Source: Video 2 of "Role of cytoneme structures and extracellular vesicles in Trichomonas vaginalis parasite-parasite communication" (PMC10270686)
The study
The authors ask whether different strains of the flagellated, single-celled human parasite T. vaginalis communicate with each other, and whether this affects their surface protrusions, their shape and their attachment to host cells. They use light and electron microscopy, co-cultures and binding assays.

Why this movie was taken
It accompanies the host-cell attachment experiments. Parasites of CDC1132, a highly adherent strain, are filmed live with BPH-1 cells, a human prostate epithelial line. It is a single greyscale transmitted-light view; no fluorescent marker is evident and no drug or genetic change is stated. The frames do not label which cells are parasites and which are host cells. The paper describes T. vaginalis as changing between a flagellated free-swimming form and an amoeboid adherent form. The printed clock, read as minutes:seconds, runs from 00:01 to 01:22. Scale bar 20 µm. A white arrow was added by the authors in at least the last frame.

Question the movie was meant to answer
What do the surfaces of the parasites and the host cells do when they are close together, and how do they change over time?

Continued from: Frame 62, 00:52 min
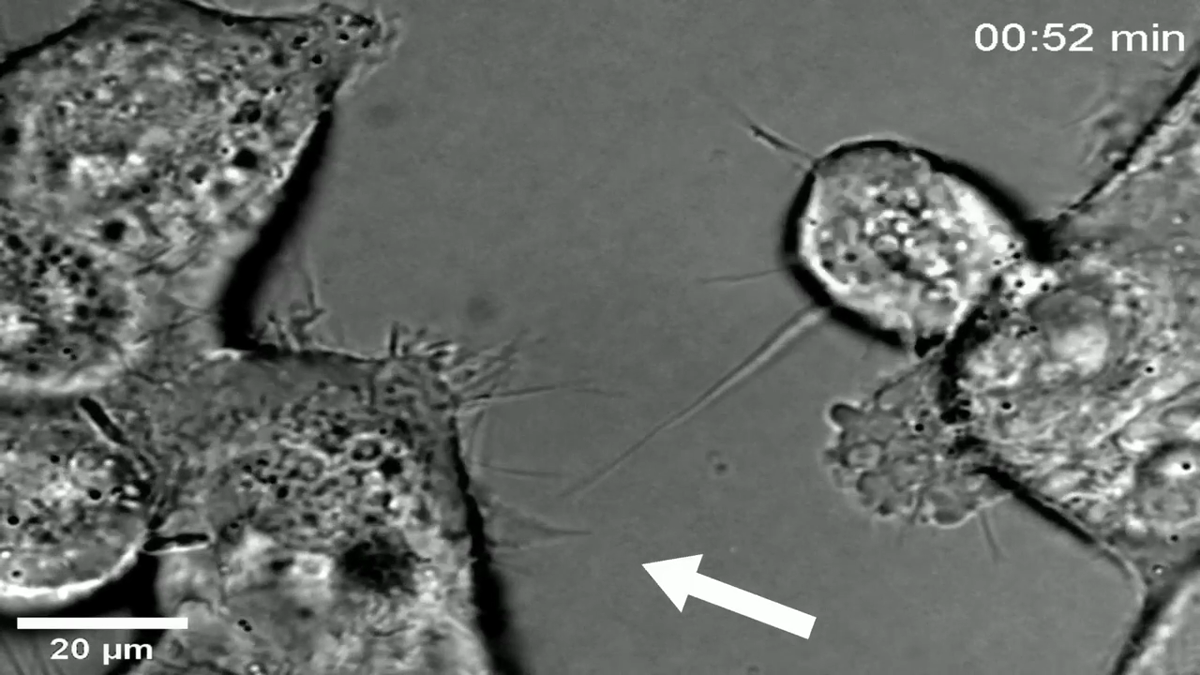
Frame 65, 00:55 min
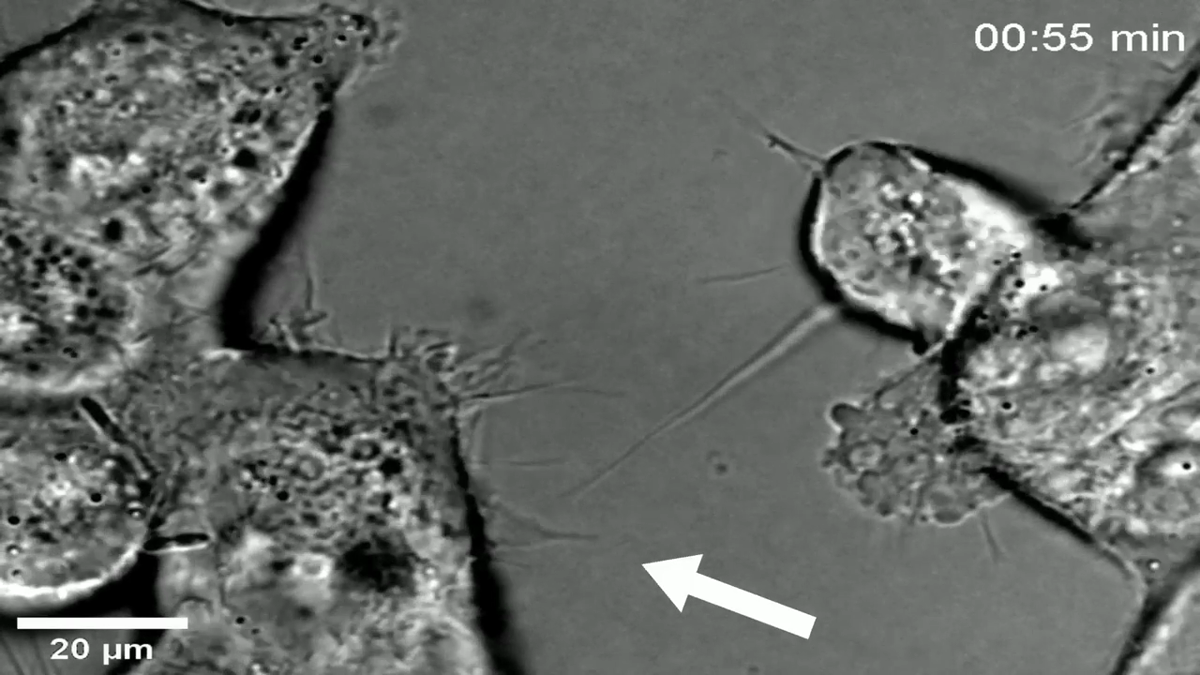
The compact cell is shifting its body back toward the neighbour it adheres to, taking further the broadening of their junction. It holds nearly still until about 00:53, then its free edge withdraws 1-2 µm, its upper shoulder stretches a few micrometres along the right-hand group into a straighter taper, and its granules rearrange. The neighbour's granules stay put, so this is local. Like the earlier pull-backs, the move comes in an abrupt step, which suggests episodic cortical actomyosin contraction or a tilt on a retained contact rather than steady crawling.

The long process lengthens slightly at its base while its far course holds, again as an anchored tether would. The short flank process also keeps its position as the cell edge retreats, leaving a faint gap at its base; it may be anchored too, though focus could hide the connection. The upper process's thickened part moves with the body, but a faint tip lingers, so my claim that its tip is free is less secure.

The opposite group's spikes only sway, the ruffled lobe barely changes, and no contact across the gap is resolved.

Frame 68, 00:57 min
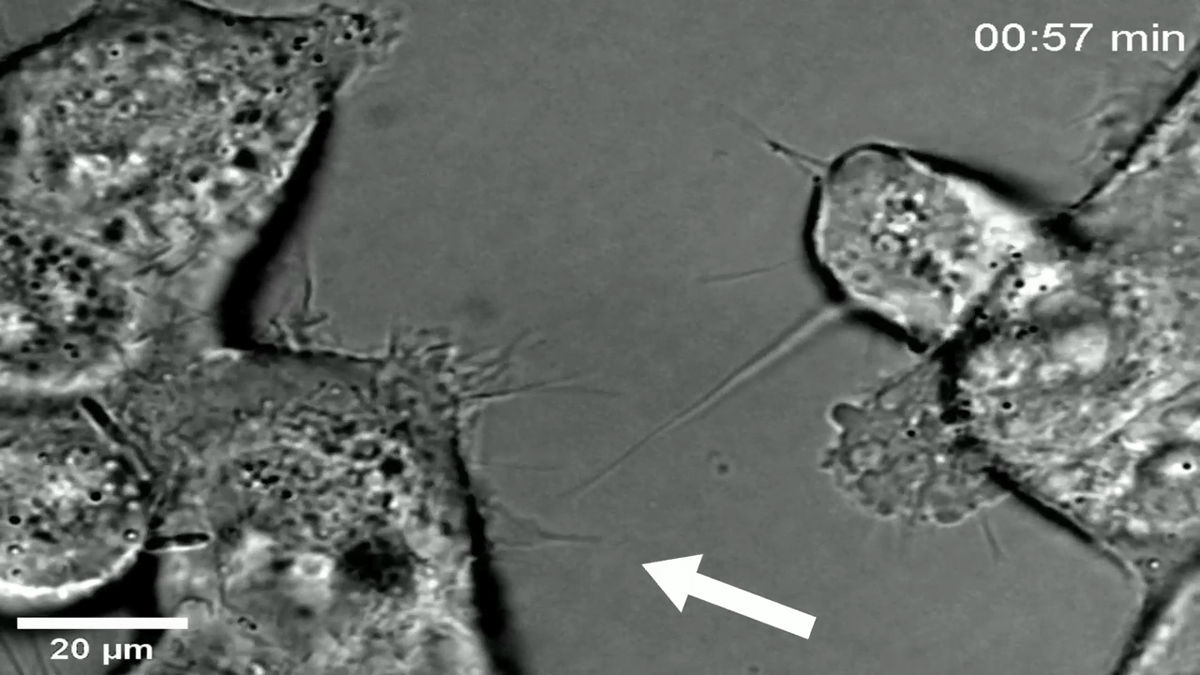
The compact cell's step toward its neighbour is running down. Over about two seconds its free edge and upper margin draw back by only about 0.5 µm, mostly after the first second. Inside, granules rearrange and drift slightly toward the junction, while the tapered shoulder and neighbouring cytoplasm stay nearly fixed. Residual cortical tension moving cytoplasm into an already broadened contact would probably do this, although a small tilt could look similar. It also fits the earlier pattern of abrupt steps followed by near-pauses.

The long process keeps its far course and its base on the flank, so the tether holds. The short flank process also stays in place, and its shaft can now be followed closer to the cell, so the gap I noted at its base was probably focus rather than a break. The upper process's thickened part moves slightly with the body while its faint tip remains, again leaving distal anchoring possible.

The opposite group's spikes show only slight changes, the ruffled lobe holds its outline, and no attachment across the gap is resolved.

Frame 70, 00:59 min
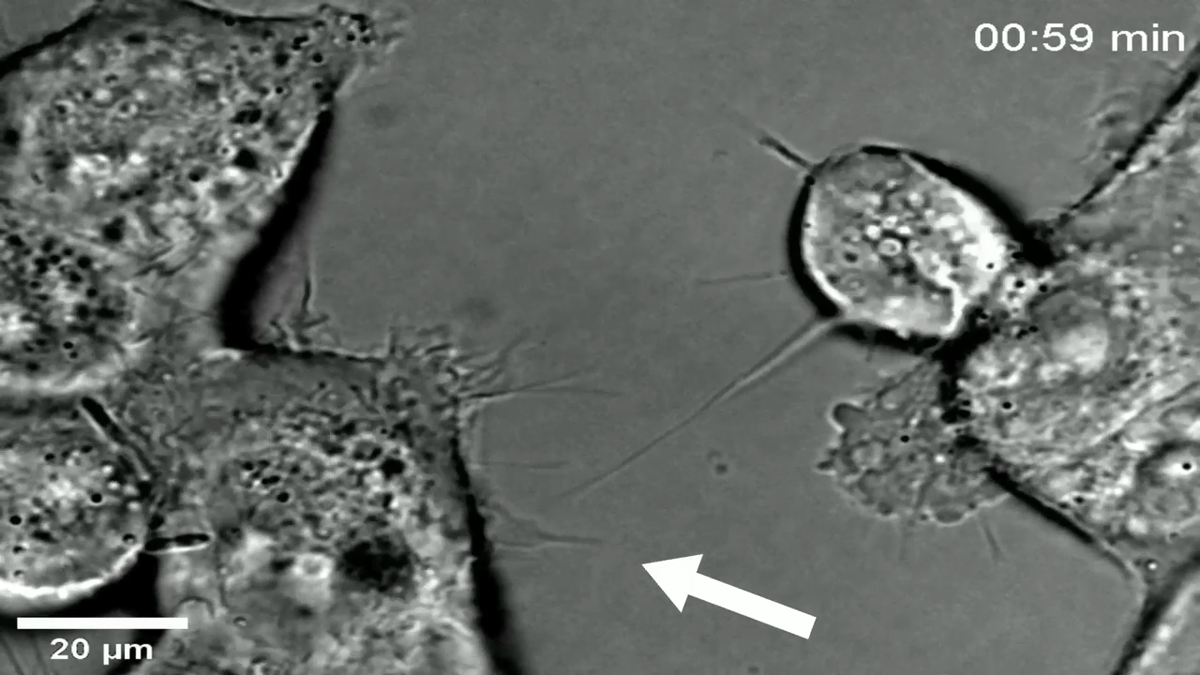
The compact cell snaps back toward the gap and rounds up, ending its shift toward the neighbour. It holds still at first, then within about a second its free edge advances roughly 2 µm, its stretched shoulder draws in to a convex curve, and its rear forms a distinct rim against the right-hand group. Cortical tension rounding the cell as part of its junction loosens would probably do this, though such a sudden change could also be a tilt. The cells still abut, so this is not detachment, and the rounding at 00:44 reversed.

The dark granules at the junction stay in place as the rim draws away, so the cytoplasm whose owner was unclear at 00:52 probably belongs to the neighbour.

The long process shortens at its base with its far course fixed, and the flank and upper processes keep their distal ends while the cell edge or thickened base moves, supporting distal anchoring. The ruffled lobe refolds slightly. One spike on the opposite group becomes clearer, perhaps through focus, and no attachment across the gap is resolved.

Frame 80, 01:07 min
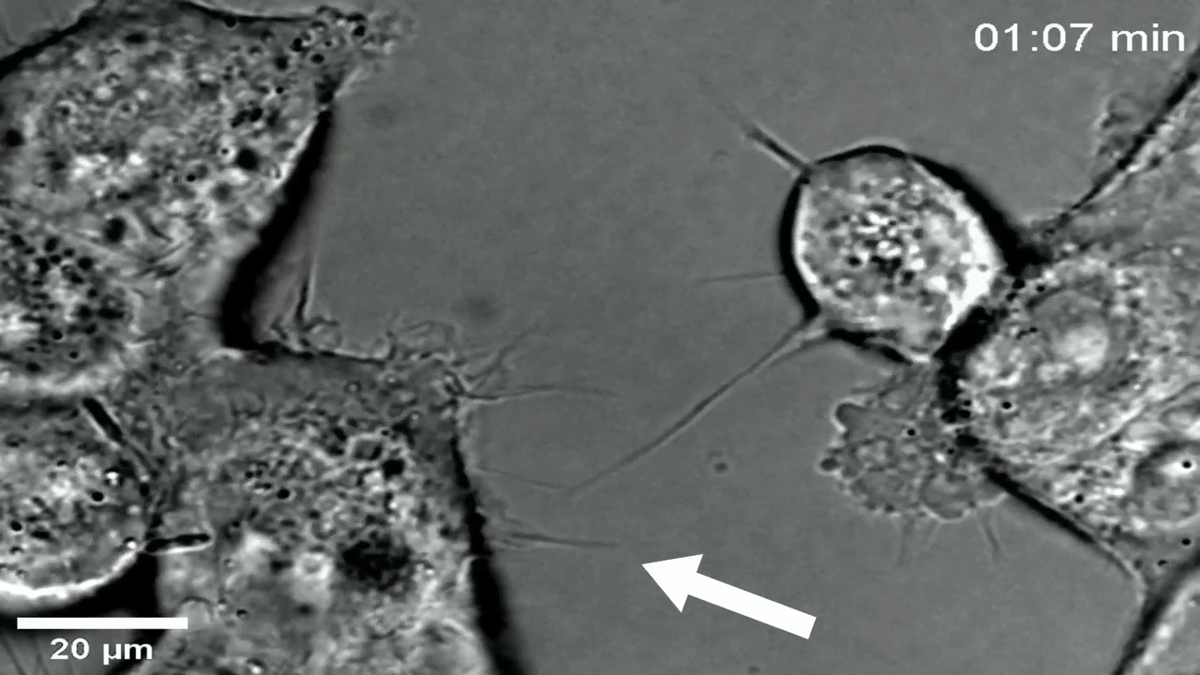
The compact cell continues to round up and draws its rear farther off the neighbour, while its lower end is pulled into a point beside the ruffled lobe. The point forms by about 01:03, the free edge gains about 1 µm, and the cleft deepens gradually. In the last second or two, the granular material at the junction gives way to a darker gap. Cortical tension combined with a few remaining attachments would probably do this, though a tilt could also open the cleft, and detachment is still not shown.

The flank is now drawn to a corner where the long process begins, and the shaft narrows there while its far end stays fixed. This suggests renewed tension on an anchored tether.

Across the gap, one thin spike pivots by about 3 µm, closing steadily on the tether until its tip lies at or over the tether's far end. The two then form a shallow V, the first apparent meeting of extensions from both sides, although membrane contact is not resolved. The spike near the arrow straightens and reaches about 2 µm farther, consistent with filopodial probing. The ruffled lobe swells its knobs without spreading.

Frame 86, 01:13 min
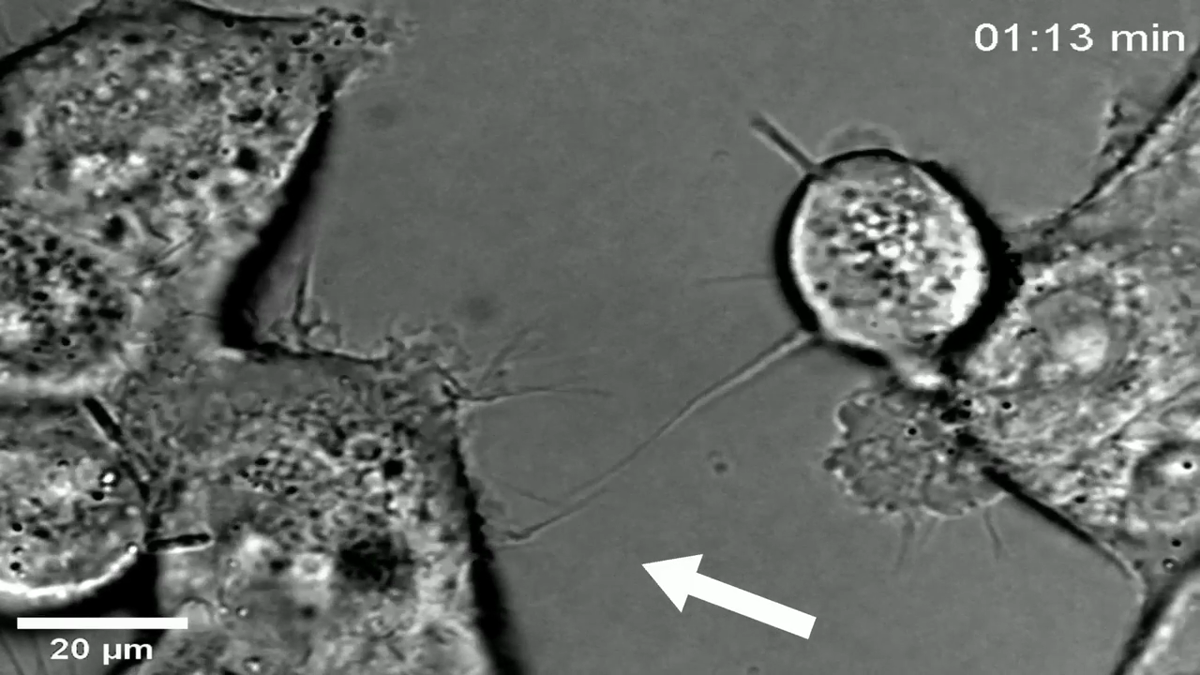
Two extensions from the opposite group now converge on the compact cell's tether. The thin upper spike, which reached the tether's end by 01:07, keeps its tip there, although it fades briefly. The spike near the arrow, about 14 µm long and straight until about 01:09, tilts toward the tether by 01:11, then swings several micrometres until it lies parallel to it, overlapping its far part by about 5 µm. At 01:13 the two shafts are still separate lines less than 2 µm apart. So the spike did the moving, while the tether's course barely changed. A filopodium pivoting at its base, drawn in as its membrane begins to stick to the tether or to the first spike, would probably do this; flow or chance swaying could too, and no transfer is visible.

The compact cell keeps rounding, with a continuous rim facing its neighbour. Its pointed lower end swells into a short cytoplasmic neck by about 01:11, leaving it apparently held mainly there, so it is still not detached. A faint dome appears on its upper margin only at the end, probably a bleb raised by cortical pressure. The ruffled lobe loses the drawn-out strands that ran up to this end, and otherwise refolds without spreading.

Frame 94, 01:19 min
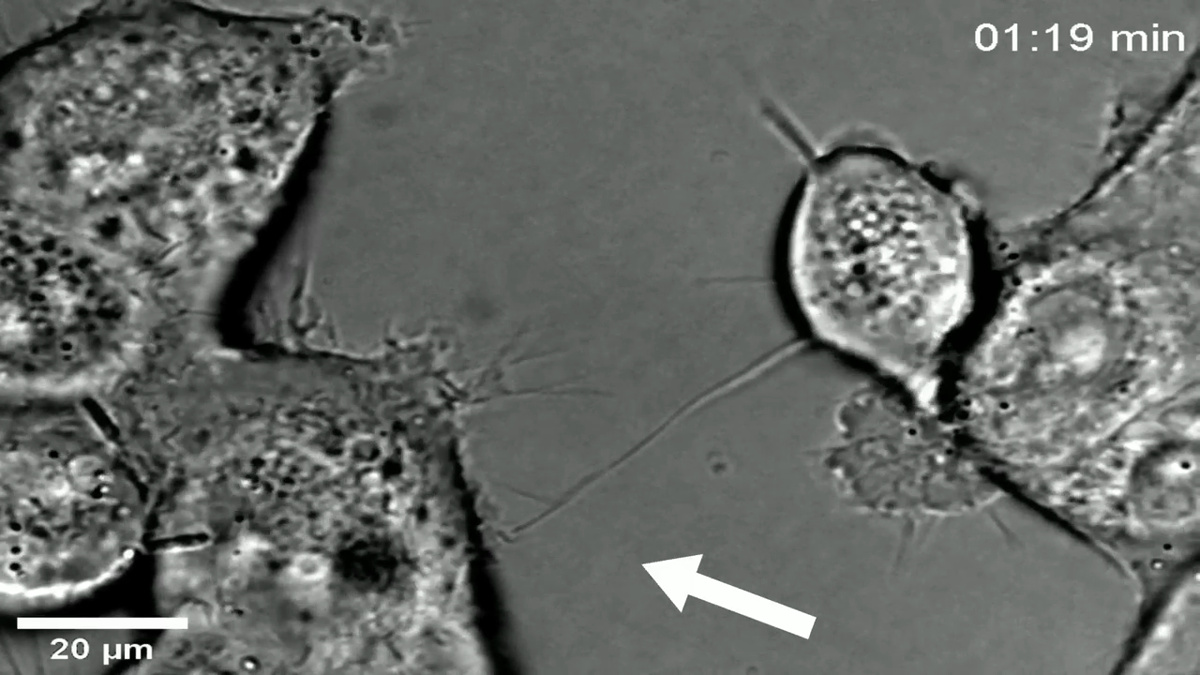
The spike and the tether zip into a single strand. Within about a second or two of 01:13 the two parallel shafts collapse together, and over the stretch where both had been visible one line remains with stronger contrast than either had. The thin upper spike still joins it at the tether's former end, so the strand is now branched. The joined part then straightens while a short kinked root stays at the opposite group's edge. Two resolved filaments closing sideways and then staying together favour real adhesion over chance overlap, and the straightening suggests tension; membrane fusion is not shown and no material visibly passes along it.

The compact cell is peeling its rear off the neighbour and is held mainly by a stalk at its lower end. Its gap-facing edge stays almost still while the rear draws in by 1-2 µm, mostly between 01:13 and 01:17. The dark cleft extends down beside the neck, which tapers to a point near the ruffled lobe, making the cell pear-shaped. Cortical actomyosin tension rounding the body against one remaining adhesion would probably do this, though a tilt could contribute. A small bulge rises on the rear shoulder from about 01:16 and stays, probably a bleb; the dome on the upper margin persists. The upper process swings with the turning body, and the ruffled lobe only refolds.

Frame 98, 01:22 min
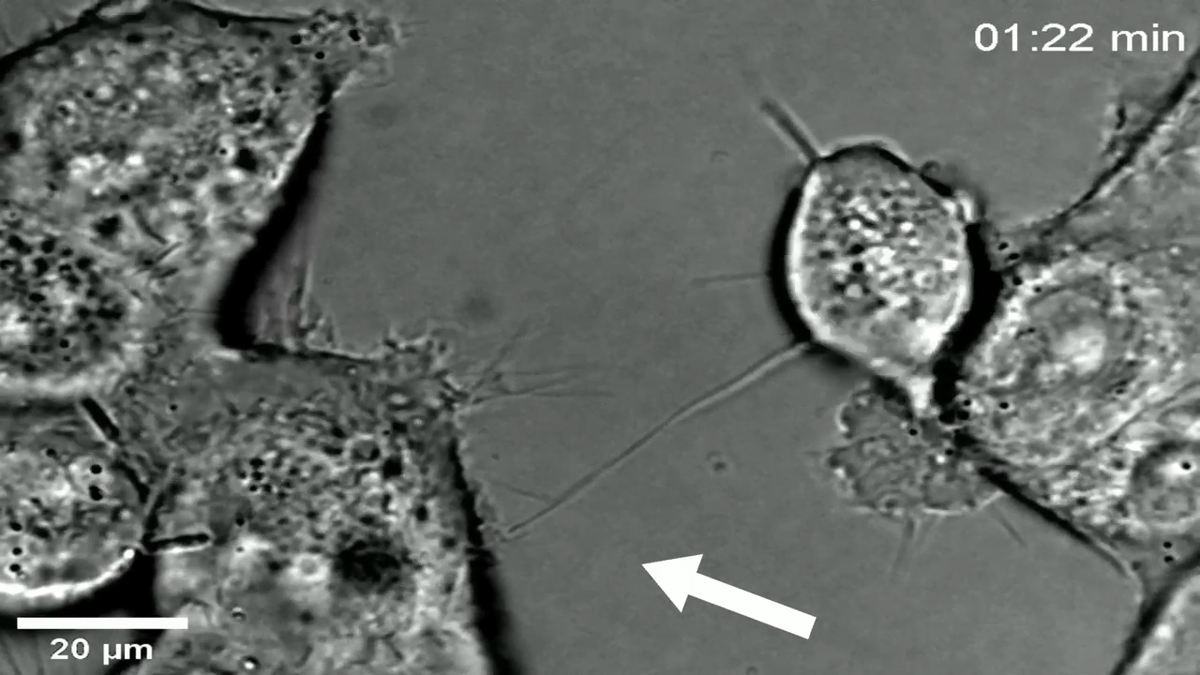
The compact cell is settling onto its lower stalk rather than letting go. In three seconds its free edge and rear barely move, while the tapered neck becomes a narrower, more upright stalk, mostly by 01:21, and the lower flank above the ruffled lobe loses its smooth outline. Cortical tension drawing cytoplasm into the rounded body around a retained adhesion would probably do this, though a tilt could contribute. The dome on the upper margin flattens, as a bleb does when the cortex reassembles beneath it, while the rear-shoulder bulge persists.

The branched strand across the gap holds, nearly straight from the compact cell to within about 2 µm of the opposite group's edge, with the thin upper spike still joining it partway. At its far end the kinked root now looks like a separate short stub beside the strand, so the last link to the edge cannot be followed; the root may have slipped or simply left focus. The upper spikes there rearrange slightly.

By the end, the extensions have probed, met and held: the thin spike has stayed at the tether for about 14 seconds and the zipped strand for about eight. Membrane fusion, transfer and each owner's identity remain unproven.

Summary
Adherent cells here keep grip and shape under tension while thin processes explore the gap between them and finally join. The compact cell shifted toward its neighbour in abrupt steps (00:18-00:25, 00:52-00:57), returned (00:35-00:44, about 00:59), then rounded and peeled away from about 01:07. At 01:22 it still stood on a narrow stalk. Episodic cortical contraction with uneven adhesion is the likely cause, though tilting could mimic some steps. From about 00:09 until 01:11, its long process kept its visible far end in place to within about 1 µm while its base moved by several micrometres, as an anchored tether would.

From about 00:25, two protrusions on the opposite group reached outward, probably by actin polymerisation. The thinner one pivoted until its tip met the tether's end at about 01:07. The pointed one, by then about 14 µm long, swung over at 01:09-01:13, lay parallel to the tether less than 2 µm away, and merged with it sideways by about 01:15. The branched strand lasted to the end. A faint line ran toward that edge at 00:01 and faded by 00:09, so part of this strand's path had been nearly bridged before; but the spike's rotation and the closing of two separate lines argue against refocusing alone.

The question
Largely answered for behaviour, less for ownership. Both sides of the gap bear active surfaces: processes anchor, extend, swing, meet and zip together, while the compact cell changes from wedged (00:01) to rounded (00:44), flattened back against its neighbour by 00:57, and finally stalked (01:22). The compact cell is probably the parasite: at 00:39-00:42 it briefly shows splayed, fast-moving filaments like the flagella of parasites in the companion movie, and its size fits those parasites by their scale bar. Its tether would then be cytoneme-like, matching the cytonemes over 20 µm long described between trichomonads and host cells (PMC12500116), and the opposite spikes would be host filopodia. The showing was brief and nothing is labelled, so this is moderate confidence at best. The ruffled lobe could be parasite or host. Membrane fusion, transfer and new parasite attachment are not demonstrated.

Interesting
First, the sideways merging of spike and tether suggests that filopodia capture and zip onto processes from another cell, perhaps helped by the thinner spike already touching there. I am fairly confident of the movement, less of true membrane adhesion. Differently coloured membrane labels on parasites and host cells, imaged in fast three-dimensional stacks, would show ownership and contact.

Second, the compact cell moves in abrupt steps separated by pauses, with small bulges that come and go. This could reflect pulses of cortical tension. I am fairly confident of the steps, less of their cause. Three-dimensional imaging would exclude tilt; an actin reporter and contractility inhibitors, applied separately to each species, would test mechanism.

Third, the ruffled lobe cycles between notched folds and rounded knobs (clearest at 00:44), yet its outer tip draws back 2-3 µm by then and recovers only about 1 µm. It may be a protruding edge whose adhesions fail. The cycling is clear, the explanation speculative. Species labels plus adhesion imaging, such as interference reflection, would test it.

